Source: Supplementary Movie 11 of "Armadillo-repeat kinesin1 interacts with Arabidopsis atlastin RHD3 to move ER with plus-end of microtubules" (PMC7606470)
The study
The authors screened for mutations that modify the root hair phenotype of the Arabidopsis rhd3 mutant, and use live imaging of growing root hairs to test how ER-shaping proteins and microtubules relate to each other. RHD3 is an atlastin-type GTPase that fuses ER tubules. ren9-1 carries a premature stop codon in the motor domain of ARK1, a kinesin found at the plus ends of growing microtubules.

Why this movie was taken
It shows RHD3 in a root hair without functional ARK1. The companion, Movie 10, shows the same marker in rhd3-1 expressing YFP-RHD3, used as the comparison. One greyscale panel shows a single growing ren9-1 root hair of a young seedling; the signal is YFP-RHD3, which labels the ER. 100 frames. No clock or scale bar is printed. The methods give 100 ms between frames for short-period RHD3 (RFP-RHD3) imaging and 100-frame sequences for streaming analysis, so about 10 s in total is likely but not stated for this file.

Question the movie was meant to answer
How is RHD3 distributed along a growing ren9-1 root hair, and how does its signal move?

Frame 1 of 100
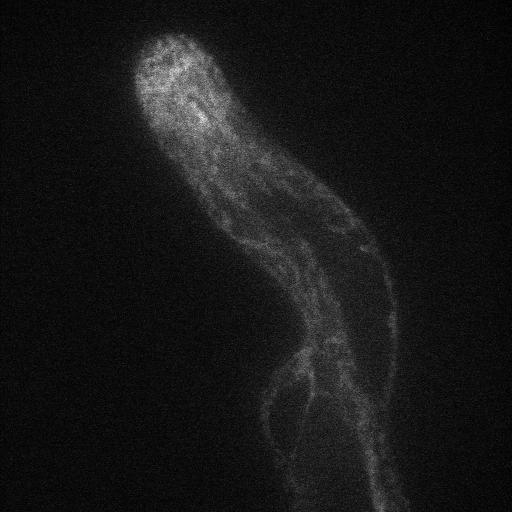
A root hair is a single epidermal cell that grows only at its tip, where secretory vesicles deliver new membrane and wall. The ER supplies that pathway, and RHD3 keeps it connected by fusing tubules into three-way junctions. In plant cells, actin and myosin drive most ER streaming. Microtubules help steer growth and can shape ER locally, and ARK1 rides their growing plus ends. This hair lacks functional ARK1, so the movie asks where RHD3 sits and how it moves without that link.

At the start, YFP-RHD3 is concentrated in the apical dome and the cytoplasm just behind it, as expected for a growing hair with a cytoplasm-rich tip. The ER there is too dense to resolve into tubules, apart from mottling and a short bright streak behind the dome, probably bundled tubules or a small sheet. Down the shank, the ER thins into lengthwise strands and a cortical layer around unlabelled spaces, most likely vacuole, crossed or bordered by cytoplasmic strands. The hair also bends along its length; ark1 mutants are known for wavy hairs, so this fits, though one hair proves little. RHD3 therefore still reaches the tip without ARK1. A single frame cannot show whether it is streaming or how fast the tip is growing.

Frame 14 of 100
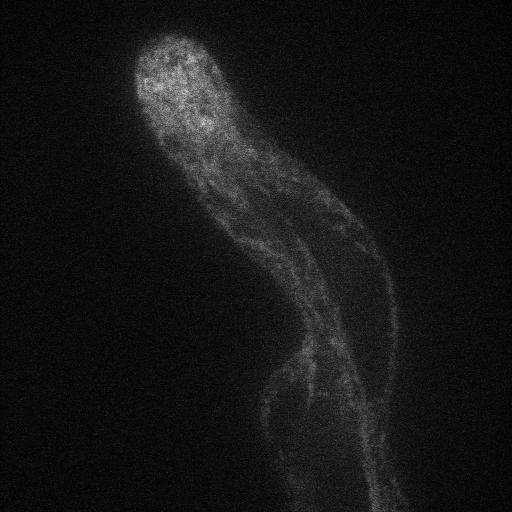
RHD3-bearing ER is being carried along as well as reshaped within an almost stationary cell outline, so this membrane clearly moves without ARK1. If frames are 100 ms apart, the interval is about 1.3 s, too short for tip growth to show. The dominant drift is toward the root: the streak behind the dome shortens into a compact patch that ends slightly nearer the shank, and ER on the convex side and in the main strand farther back slides the same way. Just inside the concave flank, ER shifts a little toward the tip. Opposite movement in neighbouring lanes cannot be specimen drift; it is what actin–myosin streaming would produce, though neither is labelled.

In the apical dome, the brighter band lying across the cell persists for most of the interval and then breaks into mottling, so local rearrangement adds to the transport. Farther back, a thin strand bordering a vacuole-like space dims along its rear part but can still be traced to the cell periphery. Near its front it meets a short side arm running to the main strand, and this three-way junction is present from the first frames. The tip-high RHD3 distribution persists throughout.

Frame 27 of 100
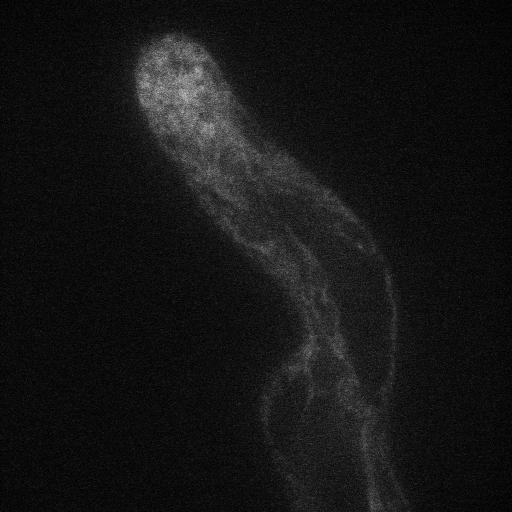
RHD3-bearing ER keeps streaming toward the root through the cell's core and convex side, while its fine pattern in the dome is remade faster than that of the shank. The compact patch behind the dome survives the whole interval and moves rearward again by about as much as before, roughly 7% of the hair's width, so this ER domain travels as a unit. Around it the apical mottling reshuffles: a dimmer pocket opens beneath the tip, perhaps where vesicles or other organelles exclude ER, and brighter membrane lies just behind it. Dense ER therefore exchanges neighbours quickly even while it drifts slowly.

In the shank, the central strands separate into a looser, looped mesh, and a thin strand becomes traceable across the vacuole-like space toward the subapical ER. Farther back, the main strand widens and a small ER loop opens in it. Actin–myosin pulling, tubule sliding and fusion could all contribute; individual fusions are not resolved. The thin strand bordering the rear vacuole-like space stays faint but continuous, and its three-way junction holds its place, so it has not retracted. Tip enrichment, streaming and local remodelling all persist without ARK1.

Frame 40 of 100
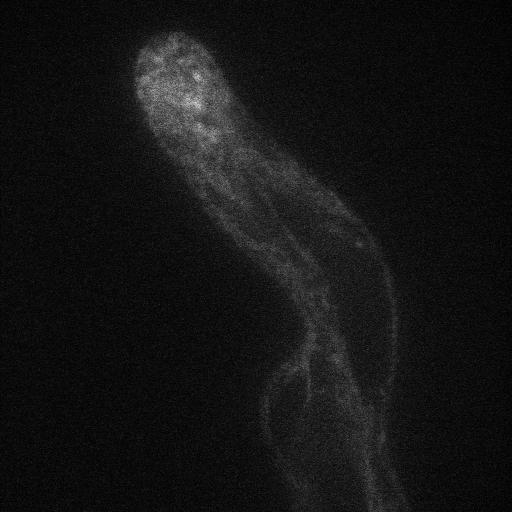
RHD3-bearing ER in the apical dome is gathering into brighter local domains while the ER just behind it continues to stream rearward. Partway through the interval a small focus sharpens on one flank of the dome and then stays nearly in place. The brightest membrane behind it becomes more compact, suggesting local bunching of tubules or small sheets, although ER shifting into focus could look similar. The older patch behind the dome spreads into an irregular cluster but moves another tenth of the hair's width toward the shank, no slower than before, and ER on the convex side slides the same way. Its drift is therefore sustained.

The thin strand across the vacuole-like space brightens and becomes distinct along most of its length, linking the subapical ER with the main bundle. Membrane may be feeding into it along actin, or a transvacuolar strand may be settling into the focal plane; growth of a new tip is not resolved, because the strand was already faintly there. Farther back, the loops close into a tighter bundle, and the rear three-way junction keeps its place. Without ARK1, stable links and moving ER thus coexist; whether their rates are normal needs the Movie 10 comparison.

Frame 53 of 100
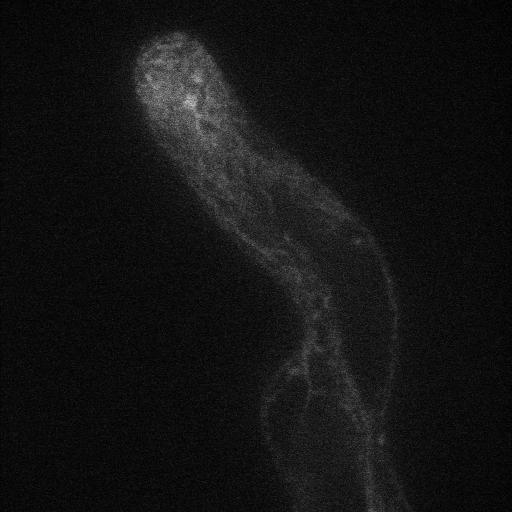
RHD3-bearing ER is condensing at one site behind the apex while the network around it opens into strands. The bright membrane in the dome draws into a compact knot, progressively over the interval, and dark gaps open between it and the neighbouring flank focus, which hardly moves. A thin tail now runs from the knot toward the shank. These are probably gathered tubules or a small sheet, with organelles perhaps filling the gaps. The knot holds its position, yet the older patch behind it, dimmer now but still traceable, continues rearward, as does ER on the convex side. The apical pool thus does not move as one body: a held domain sits at the head of a moving stream.

The strand across the vacuole-like space stays in place. Its middle stretch is faint, next to a bright node at the main bundle, so it looks like a stub at low contrast although it can be followed on both sides of the gap. Farther back, the tight bundle loosens into a small-meshed network. The rear strand's three-way junction, present since the start, remains in place. Such a junction is what RHD3-mediated fusion would produce, but no fusion is resolved here. Network-like ER is therefore maintained without ARK1.

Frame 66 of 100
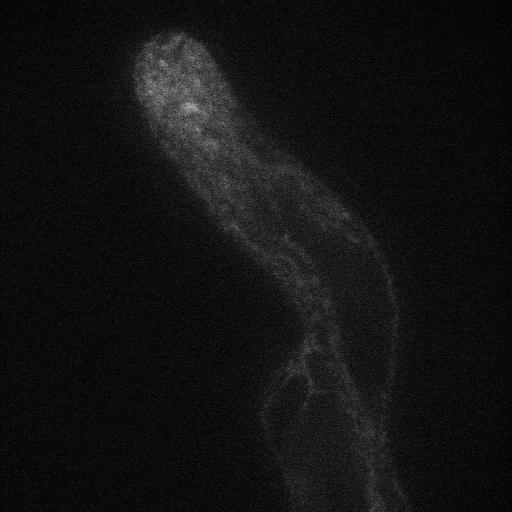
The dense RHD3-bearing ER behind the apex is loosening and joining the rearward drift, while ER along the concave flank now streams clearly toward the tip. The knot stays compact for roughly the first third of the interval while its tail fades, then spreads across the cell into a short, flatter patch and moves toward the shank by about 5% of the hair's width. Its neighbouring flank focus dims into the mottling. Behind it, the older patch brightens again, farther from the tip than before. Gathered tubules or a small sheet probably relaxed or turned relative to the optical section. At the extreme tip, darker gaps open between streaks, perhaps where vesicles displace ER.

Just inside the concave flank, many small ER features advance together toward the apex, opposite to the core. Together the two lanes form a circulation, probably driven by myosin on oppositely oriented actin bundles. The strand across the vacuole-like space persists faintly with its bright lower node. Farther back, the three-way junction keeps its shape while its free arm curves, which favours a real junction over strands briefly crossing. Without ARK1, apical ER is thus reshaped locally and transported both ways.

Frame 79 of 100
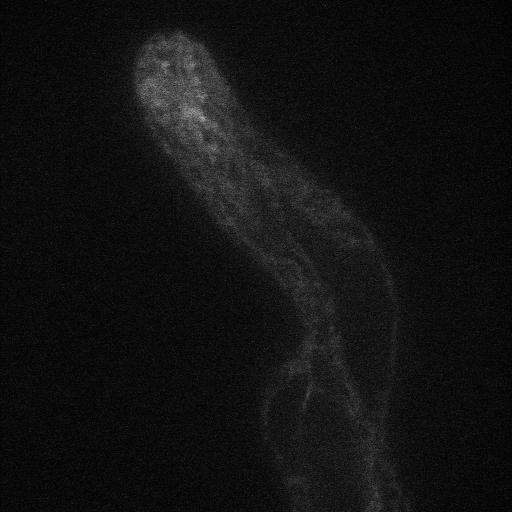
The RHD3-bearing ER behind the apex is realigning with the hair's long axis as it streams rearward. The short patch lying across the cell holds its shape for about half the interval, then becomes an oblique streak. Foci line up between it and the tip, while its rear end trails toward the shank. Tubules or small sheets may be drawn out along a lengthwise actin bundle, though actin is not labelled and ER turning into focus could look similar. The patch shifts rearward by only about 6% of the hair's width, but the older patch and the dark pocket between them keep pace, so the core moves as a stream. ER inside the concave flank continues the opposite way, toward the tip.

In the subapical shank, the thin strand still crosses the vacuole-like space, sharp until about midway, before fainter, mesh-like ER beside it makes it hard to separate. Farther back, membrane accumulates in a bright clump at the base of the rear strand, and the strand thickens just beyond its three-way junction. The junction's side arm remains, fainter toward its far end. Persistent ER links therefore gain or lose membrane without being rebuilt.

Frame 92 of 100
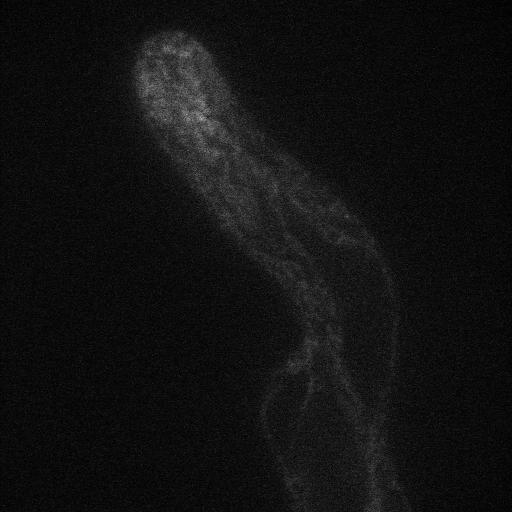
RHD3-bearing ER is drawing into longer strands in the subapical shank, while the core behind the apex keeps flowing rearward. The oblique streak extends and its bright membrane reaches farther toward the shank; the older patch ahead of it moves on at a similar pace. The aligned foci nearer the tip give way to a short band just beneath the apex, so the earlier lengthwise alignment was only partly kept. ER inside the concave flank continues toward the tip, so the two opposed lanes outlast the reshaping around them.

Within the first half of the interval, the strand across the vacuole-like space becomes distinct again from the mesh, thicker than before and with a brighter node, and shifts sideways. It links the subapical ER with the main bundle to the end, perhaps as tubules held along actin in a transvacuolar strand; the node cannot be called a fusion site. In the cortical cytoplasm near the bend, a bright ER streak opens into a small ring that is still visible at the end. Farther back, the thickened part of the rear strand dims, yet the whole strand can be followed to the periphery; the side arm at its junction is now short. Without ARK1, transport and remodelling proceed together.

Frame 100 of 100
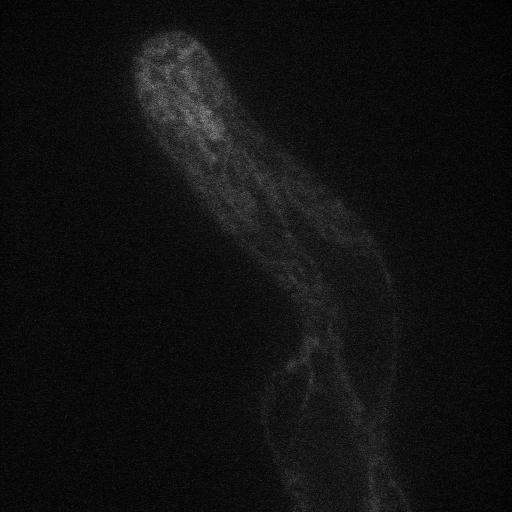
The RHD3-bearing ER is again aligning with the hair's long axis, now in the shank as well as behind the apex. The core draws into a compact lengthwise streak that continues toward the shank, with the older patch still recognisable behind it. The band beneath the apex breaks up by mid-interval, leaving ER clumps around darker pockets, perhaps filled by vesicles or other organelles. In the subapical shank, the looped mesh gives way to straighter, nearly parallel strands, probably as tubules are pulled along actin bundles, though a focus shift could contribute. The strand bridging the vacuole-like space persists, supporting a steadier connection. Farther back, the rear strand stays attached at its junction.

Over the whole movie, this ren9-1 hair keeps RHD3 enriched at its tip while its ER streams slowly: rearward through the core and convex side, tipward along the concave flank. One patch travels almost half the hair's width away from the tip in the 100 frames. ARK1 is therefore not essential for tip enrichment, streaming or rapid remodelling here. Whether its loss alters the amount, speed or pattern needs several hairs of each genotype.

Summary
Root hairs grow at the tip, and the ER behind it supports the secretory pathway that feeds growth. RHD3 fuses ER tubules into a network, which actin and myosin largely move in plants (PMC4033215). Times assume 100 ms per frame.

Without functional ARK1, YFP-RHD3 stays concentrated in the apical dome and subapical cytoplasm throughout (frames 1–100, about 10 s), while shank ER forms strands and a cortical layer around vacuole-like spaces. The ER streams slowly in opposed lanes: rearward through the core, the convex side and the main rear strand, and tipward just inside the concave flank, most clearly from frame 53. A bright patch behind the dome travels rearward for the whole movie, almost half the hair's width. On top of this, apical ER gathers into a knot by frame 53 (5.2 s), which loosens, becomes an oblique streak by frame 79 (7.8 s) and a lengthwise streak farther from the tip by frame 100 (9.9 s). A strand across the subapical vacuole-like space and a three-way junction farther back persist for most or all of the movie, changing mainly in brightness.

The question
Largely, for this one hair. Distribution: RHD3 is about three times brighter in the dome than along the shank, a ratio that changes little although overall signal falls by about 40%, probably through bleaching. The gradient partly reflects how much cytoplasm and ER each region holds. In the Movie 10 hair (rhd3-1 with YFP-RHD3), the bright zone is shorter, falling to half within about 1.1–1.4 hair widths of the tip, against 1.8–2.2 here.

Movement: the signal moves by sustained, slow streaming plus local remodelling. In the Movie 10 hair, shank ER streams mainly toward the tip along both flanks and the centre, and the dome pattern changes more slowly. ARK1 is not essential for tip enrichment or motility here. One hair per genotype, with single optical sections, cannot show that its loss causes these differences.

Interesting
First, the opposed lanes resemble the circulation or reverse-fountain streaming described for organelles in root hairs (PMC3953408), with the forward lane seen on one flank only. I am confident of the two directions; whether the asymmetry reflects the bend, the focal plane or loss of ARK1 is open. Kymographs of core and both flanks in several straight and bent hairs, with latrunculin treatment, would test it.

Second, the rear three-way junction keeps its place from frame 1 to 100 while its arms brighten, thin and curve and the main strand beside it flows past. An anchor, perhaps an ER–plasma membrane contact near the strand's base, could hold it. I am fairly sure of the persistence, but not of its cause. Co-imaging VAP27 or SYT1 with microtubules would test this.

Third, the apex seems to advance by about 4–5% of the hair's width while most of the outline farther back moves less, as slow growth would produce. Confidence is low, because small drift or changing edge brightness could mimic it. Minutes-long imaging with a wall or membrane marker would decide and could relate knot formation to growth rate.

